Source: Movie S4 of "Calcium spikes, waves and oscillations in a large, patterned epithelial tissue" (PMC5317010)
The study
The authors dissect wing imaginal discs (epithelial sacs that later form the wing and part of the thorax) from Drosophila larvae, keep them in culture and film calcium, asking which signalling patterns an epithelium can produce.

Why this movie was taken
It shows a disc from a young (early) third-instar larva, a stage when the tissue folds of the hinge region are only starting to form, for comparison with older, folded discs. The disc ubiquitously expresses the calcium sensor GCaMP5G (greyscale, brighter when calcium rises); whether the actin or tubulin driver was used is not stated for this movie. The standard culture is Schneider's medium with insulin and 5% fly extract, at 23 °C, presumably used here. Single panel, LED-excited fluorescence with a 20x air objective and CCD camera. The disc has two layers, so signals may come from different depths, some out of focus. Printed clock mm:ss, 00:00 to 30:50, about 5 s per frame (from the clock and frame count); no scale given.

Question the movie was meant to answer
Where and when does calcium change in a young disc, and how are any changes distributed across its regions?

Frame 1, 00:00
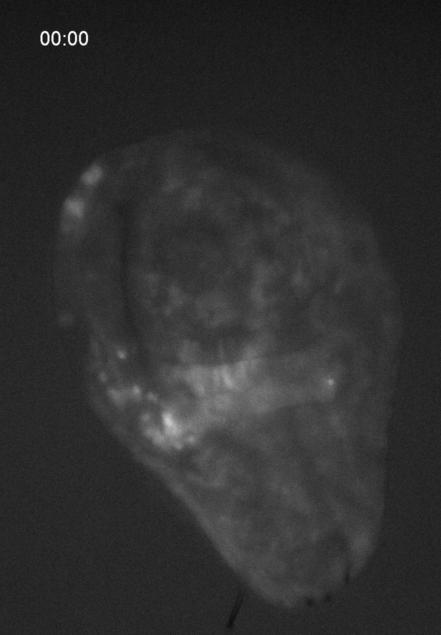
The wing disc is a flattened epithelial sac: a tall, columnar disc proper faces a thin, squamous peripodial layer across a narrow lumen. Its broad, rounded end should be the future wing blade (pouch), its tapered end the notum, with the presumptive hinge between. In disc cells, calcium is normally kept low in the cytosol by pumping into the ER and out of the cell. In other work on wing discs, stimuli such as fly extract act through phospholipase C and IP3 receptors to release ER calcium, and gap junctions let the signal pass between neighbours. GCaMP5G brightens when calcium binds, so the film tests whether a barely folded disc makes such signals, and whether its regions differ.

At the start, most pouch and notum cells appear to be near a low baseline, dim with faint mottling. The presumptive hinge stands out as a brighter band across the disc, strongest in a cluster of cells near one lateral margin; a few isolated cells or small groups along the same margin beside the pouch are also bright. These are probably cells with raised calcium, but one frame cannot separate a transient from a steady elevation, damaged cells at the edge, or thicker tissue and overlapping layers as the hinge begins to fold.

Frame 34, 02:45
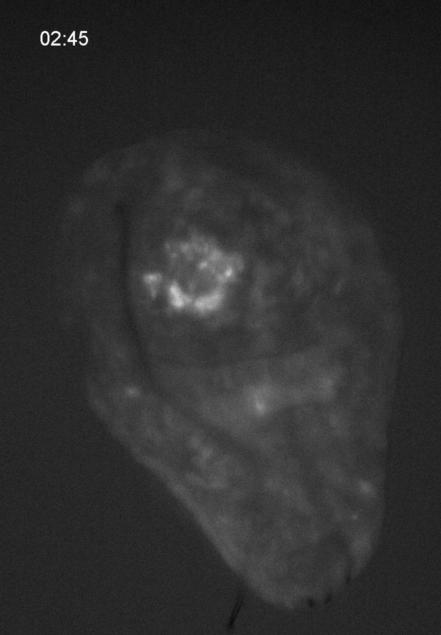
The disc is sending calcium from cell to cell as travelling waves, with separate events in different regions. Activity at the notum-hinge border near the lateral margin moves inward along the hinge band by about 00:55, with a short tongue briefly entering the proximal pouch until about 00:30, and fades by about 02:00; a small group on its notum side stays active until about 02:35. The bright margin cells beside the pouch return to baseline by 01:20, so these were largely transients rather than damage or thickness; the faint hinge band that remains could still be thicker tissue. Small groups also flare without recruiting neighbours, at the opposite notum margin around 01:35 and mid-hinge at 02:35, like the spikes and short transients described in other discs (PMC8601605).

A new event starts in the pouch at about 02:05 as a small cluster and becomes a broken ring by 02:45. Cells at the front are high while those inside are already dimmer, as expected if IP3 or calcium passes outward through gap junctions, each cell releases ER calcium, then pumps it back while its IP3 receptors are probably refractory. No visible signal bridges the hinge and this focus, so the pouch probably initiated independently, although spread through another layer or a diffusible signal remains possible.

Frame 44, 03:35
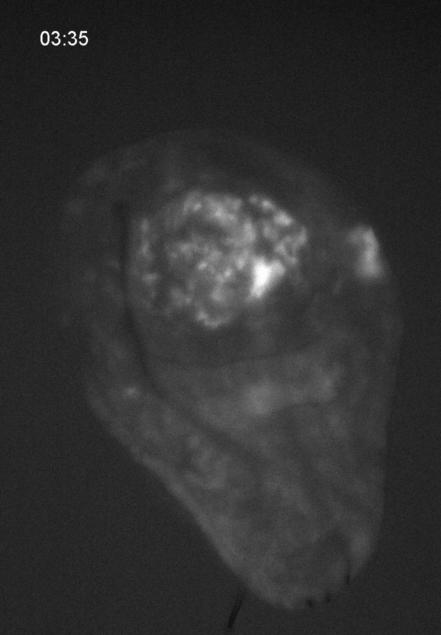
The pouch wave is still recruiting cells, but unevenly. Between 02:45 and 03:35 its front advances mainly toward the far side of the pouch and its outer rim, much less toward the hinge, and hardly at all toward the nearby groove. Relay probably depends on how well neighbours are coupled and how ready their IP3 receptors are to open; the groove could mark weaker coupling, or cells leaving focus.

Cells behind the front stay patchily above baseline, so my earlier picture of a ring with a promptly recovering interior was too simple: recovery is slow or uneven, or some cells release again. One cluster near the leading edge brightens from 03:10 and remains very bright to 03:35, either from stronger release or from signal in both layers.

A separate focus appears at the lateral margin beyond the front, faint at 03:25 and strong by 03:35. The tissue between stays dim, favouring independent initiation, though hidden spread through the other layer remains possible. Hinge and notum are mostly quiet, with only small residual spots fading.

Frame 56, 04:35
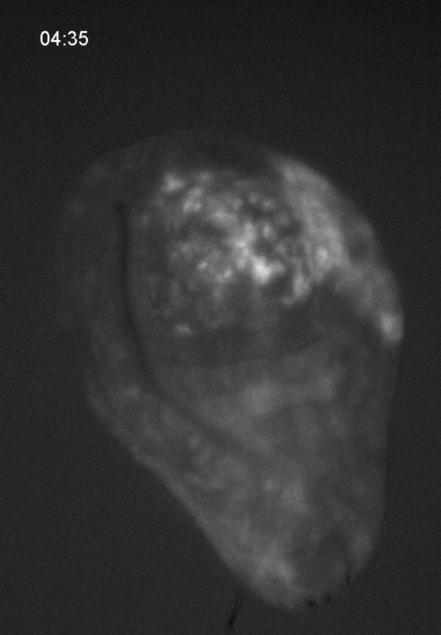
The margin focus has become a wave that runs both ways along the edge of the disc and inward to the pouch. It reaches the pouch signal by about 04:05, then spreads distally as a broad sheet, while another arm moves toward the hinge and ends in a bright tip at 04:35. Cells where it began have dimmed, so they are recovering behind the front.

The two signals differ: the pouch is mottled cell by cell, whereas the sheet is smooth with a sharp inner edge, and pouch mottling shows through where they overlap. They are probably partly in different layers, with the sheet perhaps peripodial, though defocus could also smooth it. The edge might mark a layer or coupling boundary.

The pouch wave is now nearly spent toward the groove and hinge but still creeps outward on its far side, and its brightest cluster is weakening. A smooth, faint patch rises in the central notum from about 04:20 and extends toward the notum tip by 04:35. Dim tissue separates it from the margin and pouch waves, so it probably initiated independently. The hinge barely changes.

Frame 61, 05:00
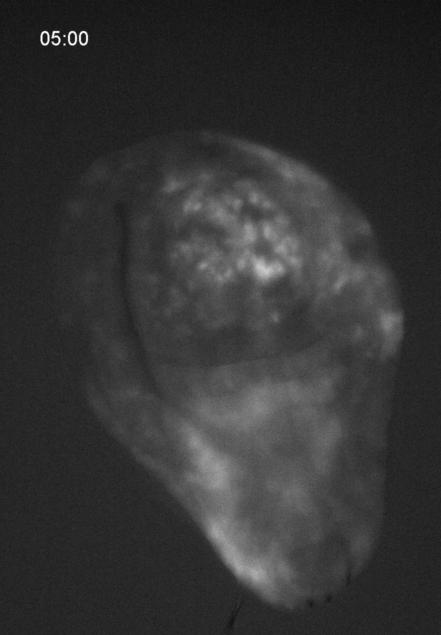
A smooth calcium wave is sweeping through the notum from a central origin, on the side of the disc opposite the margin wave. After starting near the middle of the notum at about 04:20, its front moves outward in all directions: toward the tip by 04:35, to the notum-hinge border by about 04:45, and into the hinge by 05:00. The strong patch near the hinge and the bright tip and margin strip are therefore probably local highs within one continuous wave rather than separate foci; edge-on tissue at the margin may exaggerate brightness there. The origin is well away from the margin wave's stalled tip, which favours local initiation, although a shared trigger remains possible.

The front passes the notum-hinge border with little delay, unlike the mottled pouch wave, which stopped short of the hinge. Its smoothness suggests the peripodial layer, which overlies the disc proper and need not follow the forming folds, though defocus of the disc proper could look similar.

The margin sheet is recovering behind a thin front still creeping around the distal rim, while its hinge-directed arm has scarcely advanced. As it clears, pouch mottling persists but contracts, so those cells are recovering slowly.

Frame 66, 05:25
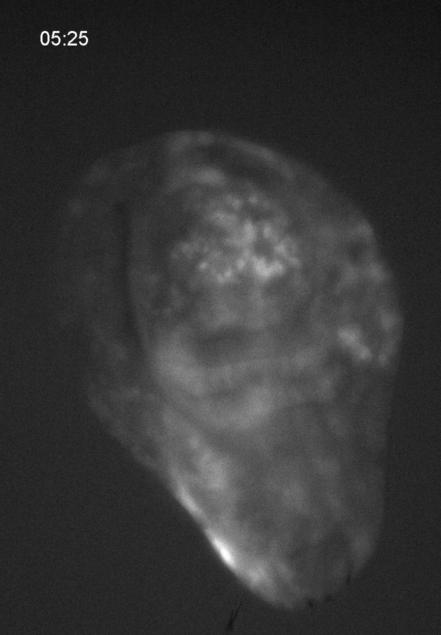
The notum wave now travels on through the hinge into the proximal pouch, tissue that the mottled pouch wave barely reached. Its front crosses the hinge at about 05:00 to 05:10, passes the sharp hinge-pouch line by 05:20, and forms a broad patch near the groove and a diffuse haze toward the mottled centre by 05:25. It goes from central notum to proximal pouch in little more than a minute at a fairly steady pace, so the hinge border scarcely delays this wave, although it confines the mottled pouch signal. Two layers would explain this best: a smooth wave in the peripodial sheet passing over pouch cells of the disc proper, which keep their own mottling. The hinge signal itself resolves into parallel bands, perhaps where incipient folds below alter the light reaching the camera.

In the notum, the patch near the hinge stays high while margin cells flare in succession, first nearer the hinge at 05:05, then closer to the tip by 05:15, with both bright at 05:25. This suggests fast relay plus renewed release, though edge-on tissue exaggerates brightness.

The margin wave's hinge-directed arm has not wholly stalled: its tip fades as a cluster just inward activates. Central pouch mottling keeps shrinking, consistent with slow calcium clearance.

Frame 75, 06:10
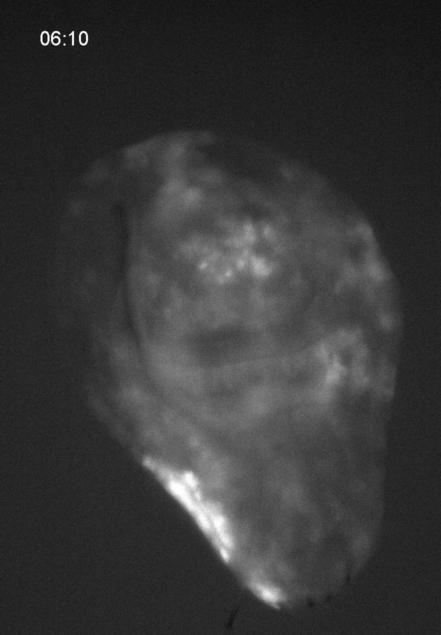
The notum margin now releases calcium far more strongly, and the signal turns from a line along the edge into a wave entering the tissue. Between 05:25 and 05:50 peak activity shifts back toward the hinge as cells nearer the tip dim, reversing the earlier order. The active strip then widens, and by 06:10 it has a sharp, cell-scale inner front. Edge-on viewing therefore cannot explain all its brightness. This mottled wave rises beneath or within tissue already lit by the smooth wave, so either recently active cells respond again or, more simply, a second layer is firing. The notum tip flares separately by 06:10, with a dimmer gap between, suggesting another focus or an unseen link.

The smooth wave meanwhile fills the rest of the pouch from the hinge side and merges with the margin sheet by about 05:35. Hinge and proximal pouch hold a plateau rather than fading, so almost all of the disc except the far side of the groove is above baseline at once.

The margin wave's hinge-directed arm keeps moving inward, reaching the hinge's end as a ragged loop with a dimmer middle. Its distal front passes toward the groove side and sends a patch inward, then weakens by 06:10. Central pouch mottling shrinks but persists, so those cells are clearing calcium slowly or still releasing it.

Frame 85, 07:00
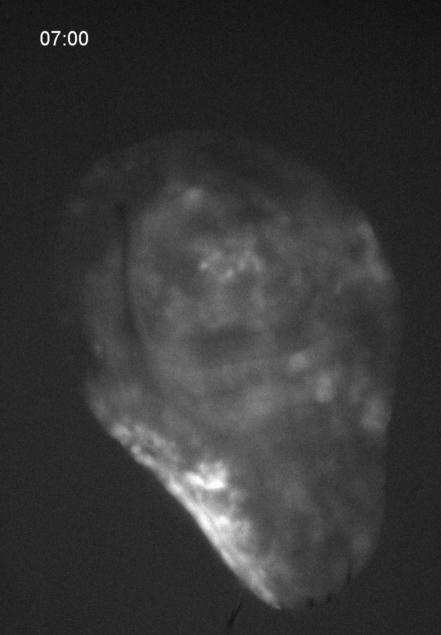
The notum wave is joining up along its margin and moving into the tissue and toward the hinge. By 06:20 the gap before the tip has filled, so the tip flare and the main strip now form one active zone; whether they began separately stays open. Spread is slower afterward: the inner front creeps inward cell by cell and becomes ragged, while its hinge-directed end advances as a net of bright cells around dimmer ones. Neighbours therefore probably differ in coupling or readiness to release. One compact group at the inner front rises sharply by 06:25, then enlarges and stays high to 07:00. The margin strip dims but stays well above baseline, so clearance lags behind recruitment.

The smooth wave passes over the groove between about 06:15 and 07:00 as a faint haze, advancing more slowly than it did across the hinge, while the groove itself stays dark. The groove therefore does not block it, as expected if the signal runs in a layer above the furrow.

Across the disc, the ragged loop at the hinge's end breaks into two small clusters, the notum-side one appearing later, by 06:35; both are fading by 07:00. A spot on the nearby margin from 06:20 grows into a modest patch, possibly a continuation of that wave or a new focus. Pouch mottling and the distal front keep declining.

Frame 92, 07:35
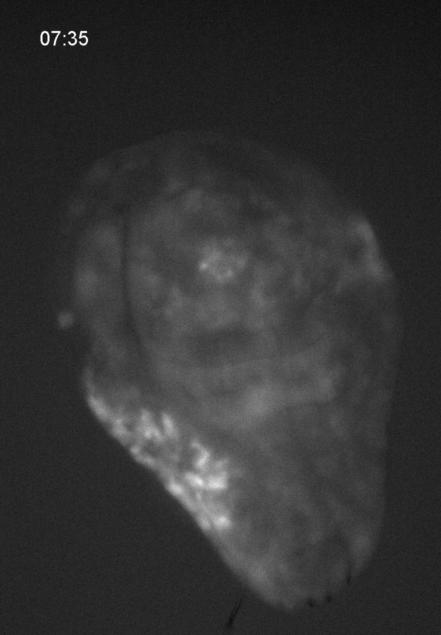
The notum wave is shutting down from the tip while still recruiting cells toward the hinge, so the active zone shifts rather than simply expanding. Calcium falls in the tip and the adjoining margin strip mostly from 07:10, and both have lost their strong, cell-scale signal by 07:35. Clearance there finally outpaces release. At the other end, cells inside the margin rise at 07:10, the margin beside the hinge follows by 07:20, and further cells between the bright groups join by 07:30 to 07:35. The compact group stays high throughout, suggesting sustained or repeated release. This patchy, stepwise recruitment again fits neighbours with unequal coupling or readiness. The front has not clearly entered the hinge.

The pouch-side cluster at the opposite end of the hinge flares again at 07:05 to 07:10, then is gone by 07:30. The nearby margin patch also subsides. The smooth wave now clears from that lateral side first, while beyond the groove it is still arriving and reaches tissue near the margin by about 07:20, so its high zone drifts across the disc toward the groove side. An isolated margin spot there brightens from about 07:25, either a local spike or a cell within the arriving wave. Pouch mottling contracts to a small rosette.

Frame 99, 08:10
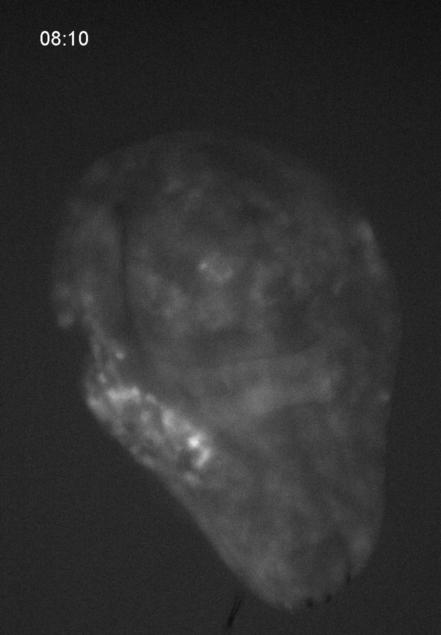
The mottled notum wave now moves around the end of the hinge, along the disc margin, rather than across the hinge band. From about 07:45 to 07:50 a thin line of cells beyond the notum's bright patch rises on the margin, and by 08:05 to 08:10 separate small spots extend beside the groove into tissue flanking the pouch. Relay there is sparse, perhaps because few cells are coupled or ready to release. The inner edge beside the central hinge stays sharp, consistent with a coupling boundary or a layer edge.

Behind the front, tipward cells clear first: the lower margin recovers by 07:50, and the compact group that had stayed high declines. Its hingeward neighbours instead become the brightest cells by 08:00, so cells differ in how long they release. The smooth wave retreats toward the groove side: by 08:10 the lateral pouch and lateral hinge have cleared, while a faint haze still covers the groove half of the pouch, the tissue beyond the groove and a strip of notum. The diffuse brightness beyond the groove is probably the leading part of this wave, so the mottled front is entering tissue where another layer is already active. A tiny spot appears on the opposite margin, while the pouch rosette shrinks to a small ring.

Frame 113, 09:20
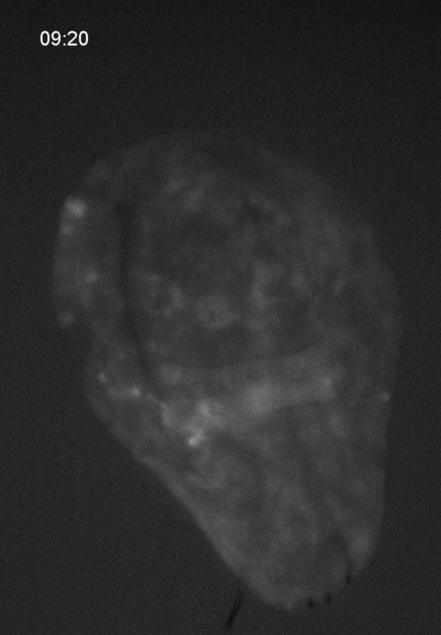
The notum wave is collapsing from the margin inward, leaving its longest-lasting release along the notum-hinge border. Cells beside the disc edge clear mostly by 08:35 to 08:45, while a narrow chain facing the hinge and one compact group stay high and fade more slowly. By 09:10 a short arm runs from this chain along the notum side of the hinge band, becoming a fainter patch by 09:20. The sharp inner edge was therefore leaky or delayed rather than an absolute barrier, although this arm could lie in another layer.

The smooth wave completes its passage across the groove: its haze covers both sides at 08:25, then clears from the pouch by about 08:55 and remains only in the tissue between groove and margin. Within that haze a few cells stand out, one group at 08:45 to 08:55 and margin cells farther distally by about 09:10, so they are probably strong responders inside a continuing wave rather than separate foci. The older isolated margin spot dims slowly, to roughly half its earlier rise by 09:20. The pouch ring and the opposite distal margin signal have faded away by about 08:45, ending those long events.

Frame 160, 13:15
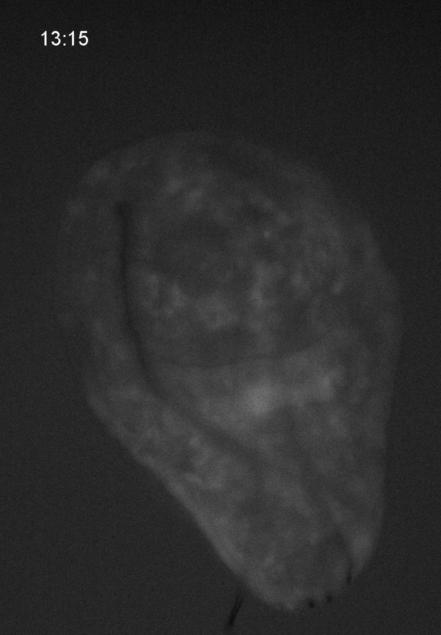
The disc passes from propagating waves into near-quiescence, broken only by small local releases. The last of the smooth wave travels distally around the groove-side rim, with cells farther along active at 10:00 and 10:40 as those behind dim, and is almost gone by 11:20; the steady order favours relay rather than separate foci. The isolated margin spot has also faded by 10:00.

The notum-hinge chain has largely cleared by 10:00, so the dark line along that border, which the bright cells had hidden, shows again; it is probably an incipient fold. The short arm beside it shifts into the hinge's groove end, peaks there near 09:50 and is gone by 10:30. The border is thus leaky to the mottled wave too, unless the two patches lie in different layers.

Single groups then flare without visibly recruiting neighbours: the notum margin beside the hinge at 10:10, the notum interior near 10:20, the notum near the hinge's other end around 10:45, and mid-hinge at 11:55. Such short-range releases resemble the spikes and small transients of other discs (PMC8601605). Stores may be refilling, IP3 receptors still refractory, or stimulation waning. The faint hinge band and central pouch mottling barely change, so they are probably baseline differences in thickness or sensor level.

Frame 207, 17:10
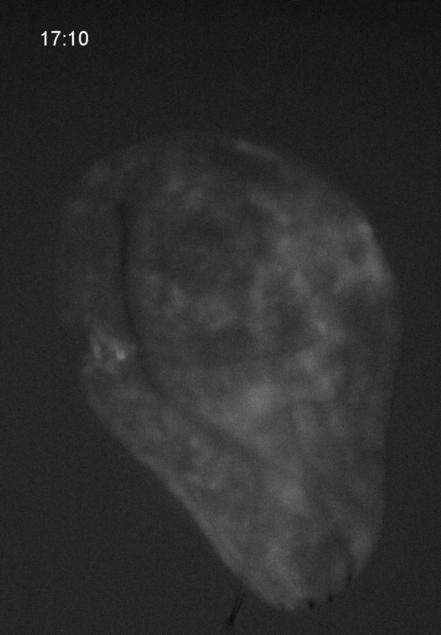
The disc is wave-competent again: the lateral margin beside the pouch fires a second wave along much the same route as the one that began near 03:25. Small flares come first, in the pouch at 13:35 and, strongly, at the hinge's lateral end from 13:45 to 14:00. The margin itself flickers faintly from 13:20 and then grows steadily from about 14:05; dim tissue separates it from the hinge-end group, so a link is unproven. By 14:55 the margin signal has spread both ways; one arm then creeps distally around the rim, while the other turns inward as a ragged chain and reaches the hinge's end by 16:30. From about 16:25 a smooth, faint signal extends into the lateral pouch, as much of the margin declines.

The repeat suggests that stores and IP3 receptors had recovered here, and that local excitability or coupling guides the path. It argues against simply waning stimulation. In other cultured discs, waves recur about every 14 minutes and retrace their pattern (PMC4980486).

Beyond the groove, spots at 16:30 become a bright cluster by 17:10, probably a separate focus. At 17:00 a smooth signal starts in the central notum and by 17:10 spans much of it, as it did 12 to 13 minutes earlier.

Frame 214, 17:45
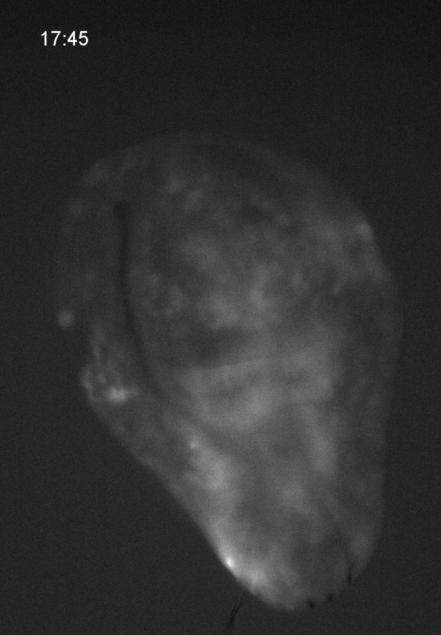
The notum repeats its smooth wave from the same central region, within minutes of the lateral margin's second wave. From its origin at 17:00 the front spreads outward: the tip brightens by 17:20, the area near the hinge by 17:25, and by 17:30 a strong patch near the hinge, a weaker strip and the tip form one lit field. In the first response the patch near the hinge was brightest first, now it is the tip, but the origin and the outward spread are the same. One wave with local highs therefore fits better than two foci. By 17:45 a few margin cells near the tip flare sharply as the patch begins to weaken.

The hinge follows in order of distance, its notum edge by 17:30 and broad bands by 17:45. On the groove side the signal still ends at the pouch border. At the hinge's lateral end it meets the lateral pouch signal by 17:40, which has moved into the central pouch as a smooth haze while cells behind it dim. Two waves, from margin and notum, are thus joining in what is probably the peripodial layer.

Beyond the groove, activity passes cell by cell toward the notum, sparing the tissue between, and a separate marginal spot appears farther distally.

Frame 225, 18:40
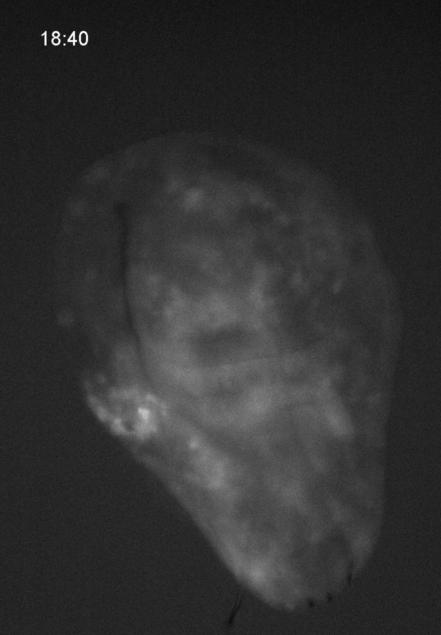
The second smooth wave spreads from hinge to pouch and then slowly declines, while a slower cell-to-cell front grows beyond the groove. The notum margin flare moves toward the hinge between 17:45 and 18:05 but weakens as it goes and is nearly gone by 18:20. At the matching stage of the first response it strengthened and entered the tissue, so this time too few neighbours were probably ready to release.

The hinge's lateral end and adjoining notum peak around 18:05 to 18:10. The smooth front passes the hinge-pouch line at about 17:55 and fills the proximal pouch beside the groove by 18:05, joining the central pouch haze around a dimmer island. It takes about a minute from central notum to here, close to the first passage, and the dim island is the same, so a focus artefact is unlikely. The island probably reflects fixed tissue shape, such as a fold or thin region, rather than cells that fail to respond.

Beyond the groove, single cells activate notumward from 18:20, form a broken ring by 18:30 and partly fill it by 18:40. The first mottled wave ran the opposite way here, so this path is probably not strictly one-way.

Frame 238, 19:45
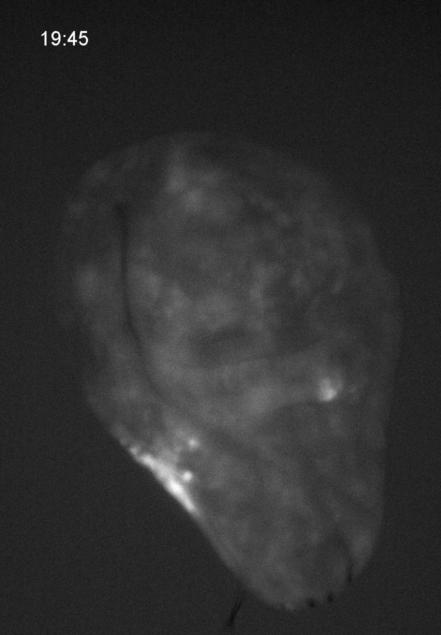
The wave from beyond the groove has crossed into the notum margin, passing the end of the hinge in the direction opposite to the first mottled wave, which supports a two-way path. Until 19:10 it moves notumward cell by cell, with a faint arm just starting along the edge. By 19:25 to 19:35 this arm is a bright strip, while the original ring recovers behind it. Between 19:35 and 19:45 its tip hardly advances, and two compact spots rise just inside instead. Tipward margin cells that flared at 17:45 to 18:05 may still be refractory. The strong response shows that margin cells nearer the hinge were ready by now, so the earlier flare may have been too weak to recruit them.

The smooth wave clears from the lateral side while still advancing on the other. It fills the distal pouch by about 19:20 and passes over the groove from about 18:50, with its haze reaching tissue near the margin beyond by 19:40. This repeats its first crossing, again slower than its passage over the hinge, and supports a layer that spans the furrow. The hinge's lateral end fires a local cluster from 19:20, at a repeatedly active site.

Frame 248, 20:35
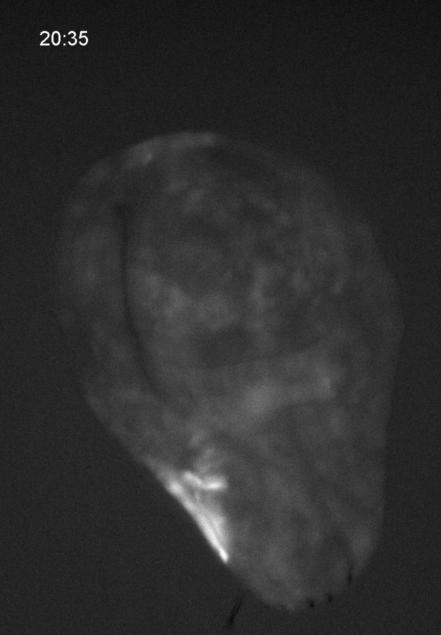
The notum margin wave regains its tipward advance and also invades the tissue inside the edge. Its front creeps until 20:25, then lights a longer stretch of margin by 20:35. Any refractoriness I suggested at the stall therefore delayed these cells rather than blocking them; IP3 receptors or ER stores may have been finishing recovery. Cells at the hingeward end of the strip meanwhile return toward baseline.

The two compact spots just inside become linked by a chain of cells by 20:10. The hingeward part then fades, while the other grows inward as a narrow finger by 20:20 to 20:35. Such selective recruitment suggests paths of better-coupled or more excitable cells, though elongated cells or a small fold could shape the signal too.

The hinge's lateral cluster subsides by about 20:20 without visibly starting a wave. As distal pouch haze fades, the distal rim brightens from 20:10 and extends toward the groove side, probably relay from the haze or a separate focus.

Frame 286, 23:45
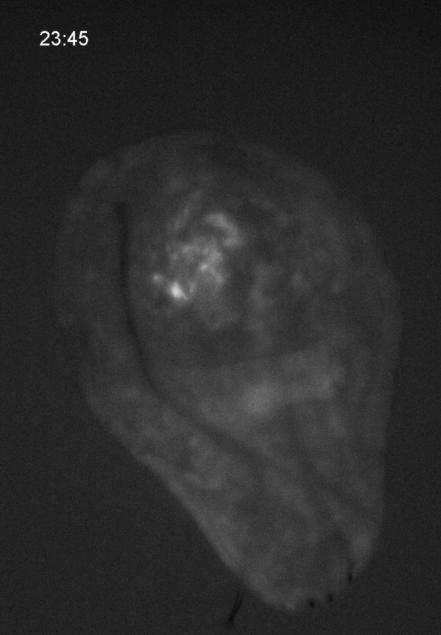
The pouch starts a second patchy calcium event of its own, after the notum wave dies and the disc falls quiet. A few cells in the groove-side half rise from 23:00 to 23:15. By 23:45 activity has spread distally and toward the groove as a network of bright cells among dimmer ones, brightest near the groove. With no bright tissue leading to it, local initiation is likely, though another layer could hide a link. Like the first pouch wave, it is mottled, again suggesting unequal coupling or readiness to release.

The notum wave turned inward rather than continuing tipward: by 21:05 the margin had dimmed while cells inside were high. The hingeward group also strengthened again up to the dark border. A smooth patch lay deeper in the notum and toward its tip from about 20:45, separated from the mottled cells by a dimmer gap; it outlasted them and was gone by about 22:10. It may be renewed release in the smooth-wave layer. Only a broken inner line of mottled cells remained at 21:40, and no hinge wave followed. Refractory neighbours, weak coupling or falling IP3 could explain this failure. Small flares at the hinge's lateral end (21:30) and mid-hinge (22:10) stayed local, and the distal rim recovered.

